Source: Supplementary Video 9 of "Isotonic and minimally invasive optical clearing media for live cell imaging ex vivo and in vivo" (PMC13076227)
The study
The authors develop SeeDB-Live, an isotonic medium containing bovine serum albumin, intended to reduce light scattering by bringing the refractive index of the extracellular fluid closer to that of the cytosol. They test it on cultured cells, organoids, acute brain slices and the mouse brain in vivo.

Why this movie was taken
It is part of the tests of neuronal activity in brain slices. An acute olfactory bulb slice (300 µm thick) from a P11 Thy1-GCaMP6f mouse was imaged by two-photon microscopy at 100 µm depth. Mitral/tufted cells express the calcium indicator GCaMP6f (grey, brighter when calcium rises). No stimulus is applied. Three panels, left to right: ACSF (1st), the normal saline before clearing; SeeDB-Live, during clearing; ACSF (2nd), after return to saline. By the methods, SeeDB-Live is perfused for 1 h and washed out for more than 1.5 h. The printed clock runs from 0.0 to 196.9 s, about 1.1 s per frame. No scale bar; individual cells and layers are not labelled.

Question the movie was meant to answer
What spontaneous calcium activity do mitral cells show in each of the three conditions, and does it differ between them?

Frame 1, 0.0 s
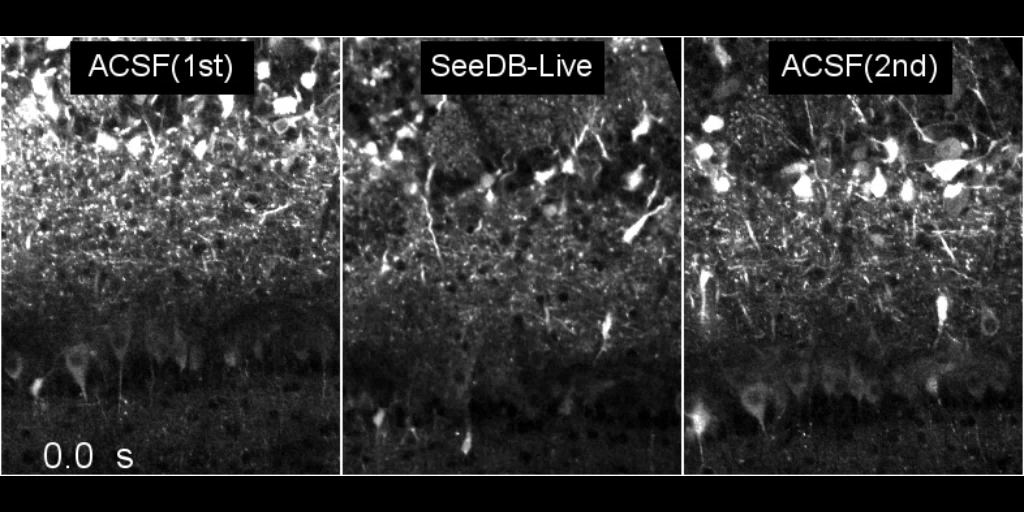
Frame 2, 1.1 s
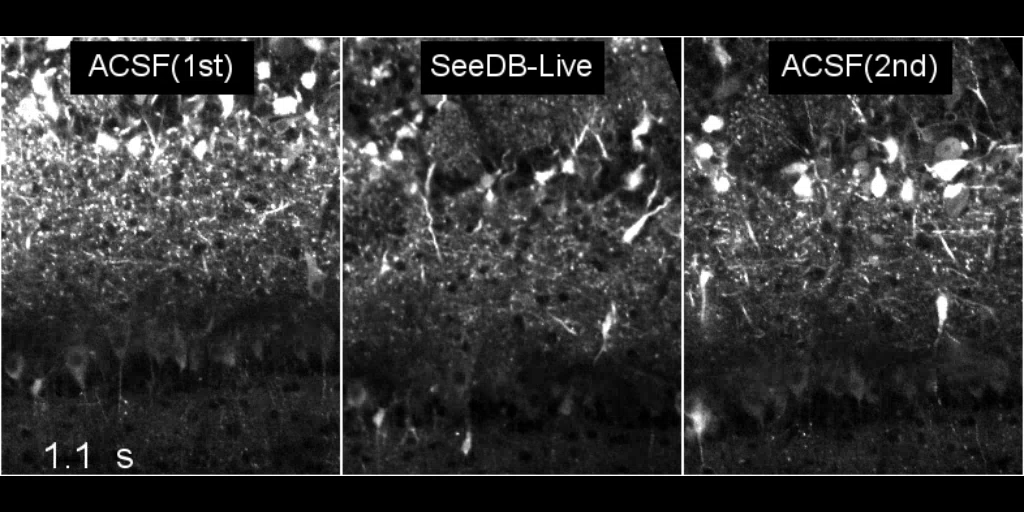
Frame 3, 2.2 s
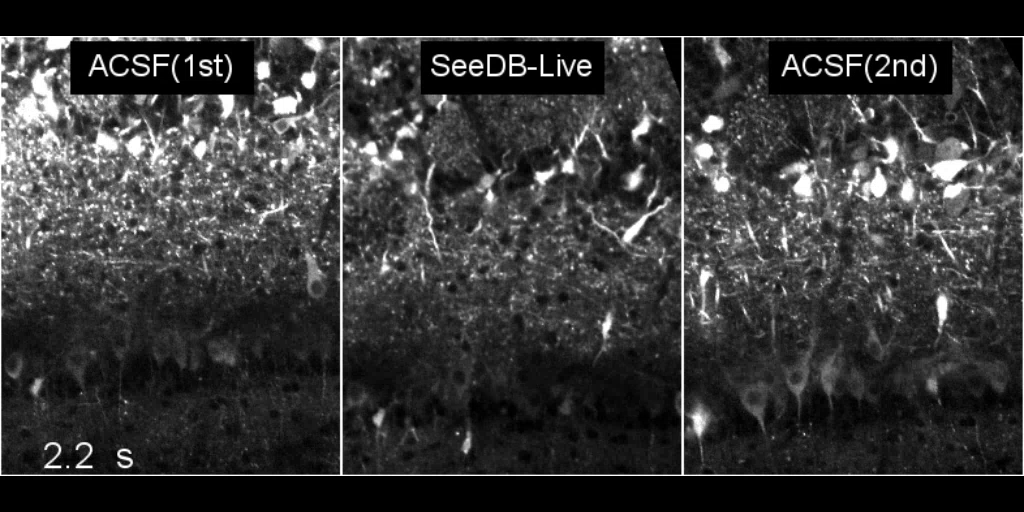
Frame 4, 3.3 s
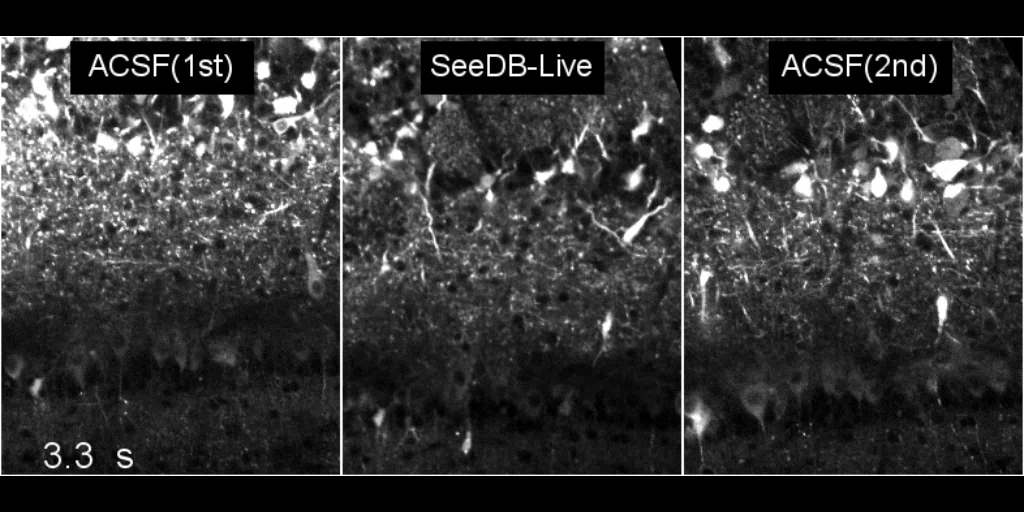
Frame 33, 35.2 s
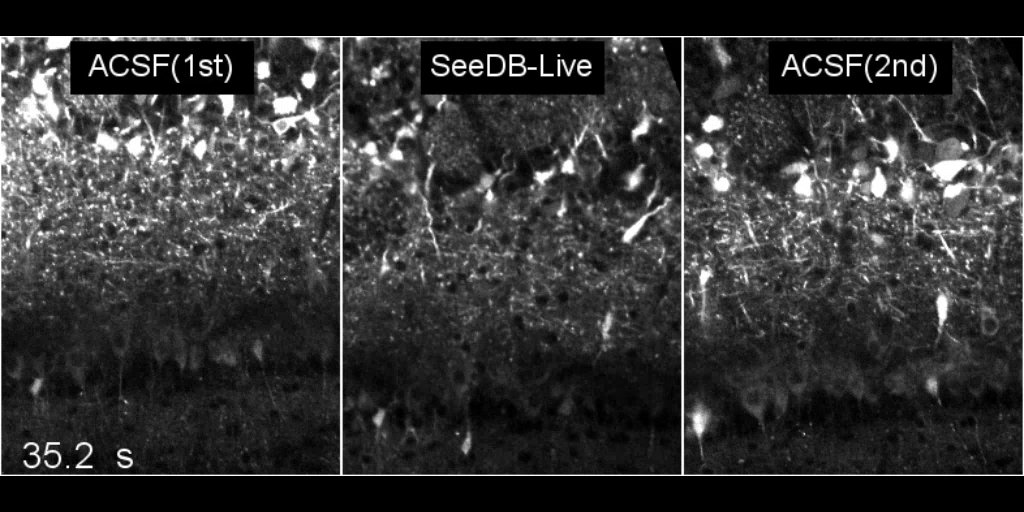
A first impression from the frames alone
After washout, mitral bursting becomes about twice as frequent and each transient becomes shorter, while SeeDB-Live stays close to the first saline. Seen: my earlier counts give the main group about 17, 19 and 39 transients in 197 s (first ACSF, SeeDB-Live, second ACSF). The half-width of the large soma falls from about 3.8 to 2.7 to 1.6 s. A return to saline should restore the first state if the medium were neutral and reversible, yet the third state differs most. Inference: a change from long, sparse bursts to short, frequent ones could reflect stronger granule cell feedback, faster burst termination by potassium currents, rebound after albumin removal, temperature, or recovery of the slice with time. Share of time elevated is roughly conserved between first and second ACSF, which hints at a regulated calcium or firing set point, but this is speculative. One slice, and 1.1 s sampling can merge bursts.

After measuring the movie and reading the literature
Mitral cell bursts speed up after medium washout
In one brain slice, all nine measured nerve cells flashed more often and more briefly in the last recording, after the clearing liquid was washed out, than in the first (seven of nine at least twice as often), but whether washout, time or a recording setting caused it was not tested.

Mitral cells in the young olfactory bulb fire spontaneous bursts, seen here as brief calcium rises. The question is whether they return to their first state once the clearing medium is washed out. The cause could not be tested: there is no sham exchange, no second washout slice, and no raw frame times.

What is seen is clear in this slice. Nine somata were matched by position. Their median count in 197 s goes from 18 in the first saline to 23 in SeeDB-Live and 47 in the second saline. From first to second saline 9 of 9 cells rise and 7 of 9 at least double. From SeeDB-Live to second saline 8 of 9 rise; c5 falls. Width shortens in 9 of 9 at each step: median 3.2, 2.3, 1.45 s. With a threshold scaled to each cell, 8 of 9 rise and 5 of 9 double. Motion, repeated frames and bleaching do not explain it. A third of large events in the last panel fill one frame, so sampling is too slow to give the true rate.

The first reader's numbers hold. That SeeDB-Live stays close to the first saline holds for rate only, and the conserved set point fails in the large soma.

The paper reports no significant difference between neighbouring conditions. Extended Data Fig. 2b plots about 0.075 Hz in the first saline and 0.13 Hz in the second, marked n.s. and not discussed. The Methods apply a three-frame median before finding peaks. My imitation of those steps shrinks the medians to 19, 21, 24; without the three-frame median they are 30, 27, 50. It does not erase the rise: 8 of 9 cells still increase. The authors' peak settings are unknown, so Fig. 3h is not shown to be wrong.

Three causes remain. Change of the slice with time (about 45%) fits the shortening that starts before washout, and the authors told reviewers that synaptic event frequency depends on time after slicing, though in cortex; the abrupt rate step counts against it. An after-effect of the medium (about 25%) fits that step but not the early shortening. A slower frame rate in the third recording (about 20%) would raise rate and shorten events together: threefold decimation of panel 1 comes close to panel 3, and superficial spots also shorten. Against it, superficial rate barely rises (0.114 to 0.136 Hz) while mitral and plexiform rates do, but those spots were not matched cell by cell.

No other movie opened (0 of 3) contains a washout. Raw frame times, and saline-to-saline exchanges on the same schedule, would decide.

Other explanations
1. Time-axis mismatch (panel 3 acquired with slower frames, shown under the shared clock), about 20%. For: it raises rate and shortens width together; panel 1 decimated by 3 gives 0.22 events/frame and width 1.27, near panel 3 (0.26, 1.32); superficial spots also shorten (2.3 / 2.1 / 1.8 s) and their autocorrelation falls (0.46 / 0.28 / 0.27); two tufted-like cells also reach 50 events. Against: twofold decimation gives only 0.16 events/frame; superficial rate changes little (0.106 / 0.114 / 0.136 Hz) against EPL (0.111 / 0.098 / 0.172) and mitral layer (0.121 / 0.101 / 0.172); c5 falls from SeeDB-Live to ACSF 2; noise per frame similar. Spots were not matched cell by cell, and c5's slow autocorrelation is partly slow drift, so this is not excluded.
2. After-effect of SeeDB-Live removal (rebound, residual albumin, return from raised total Ca/Mg), about 25%. For: the rate jump falls at washout; the medium has higher total Ca/Mg and lower Cl. Against: width already shortens in SeeDB-Live; washout lasted over 1.5 h; fully confounded with time.
3. Temperature or perfusion change, about 5%. Not testable; recovery is stated to be at room temperature.
4. Focal plane or contamination, about 5%. Planes and baselines differ between panels and could change which events pass a fixed threshold; against, width shortens in 9 of 9 matched cells.
5. Stronger granule-cell inhibition or potassium-current burst termination: untested mechanisms that could sit inside 1 to 3; this movie cannot separate them.

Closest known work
Nearest: PMC13076227 (source, opened): Extended Data Fig. 2b plots a higher second-saline frequency, marked n.s. Left as new: the same-cell rise with shortening of each transient, and the measured effect of the three-frame median on it.
PMC11275187 (passages opened): mouse mitral cells in slices switch between regular and burst firing, spontaneously in about 5%, or with GABA-A or glutamate blockers; long-lasting currents rise from 0.17 to 0.25 Hz with gabazine. Same cell type and similar rates; differs in being drug-driven patch recording, not time or washout.
PMC11873734 (passages opened): review of spontaneous activity in developing mitral cells from this laboratory; the passages read give no rate drift over hours.
PMC8032960 (opened with search words that matched nothing, so abstract only): F0 and event-detection choices change calcium results; closest for the filtering point.
PMC8982644, PMC11604457, PMC11208608 (not opened; abstracts only): mitral burst properties; acute slices changing over hours.
Eight searches found no paper reporting this shift, which is not proof of absence.

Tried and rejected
Rejected: repeated frames, bleaching and motion as causes; threshold choice as the cause of the median doubling, though the per-cell-scaled threshold leaves c6 unchanged; drift within panel 3; a change in synchrony (mean pair correlation 0.18 / 0.24 / 0.22). Not supported: a conserved set point. Weakened, not excluded: frame-rate mismatch. Withdrawn from my first draft: that the published count would hide the effect; in my imitation it shrinks it but 8 of 9 cells still rise. Videos 10-12 are not replicates.

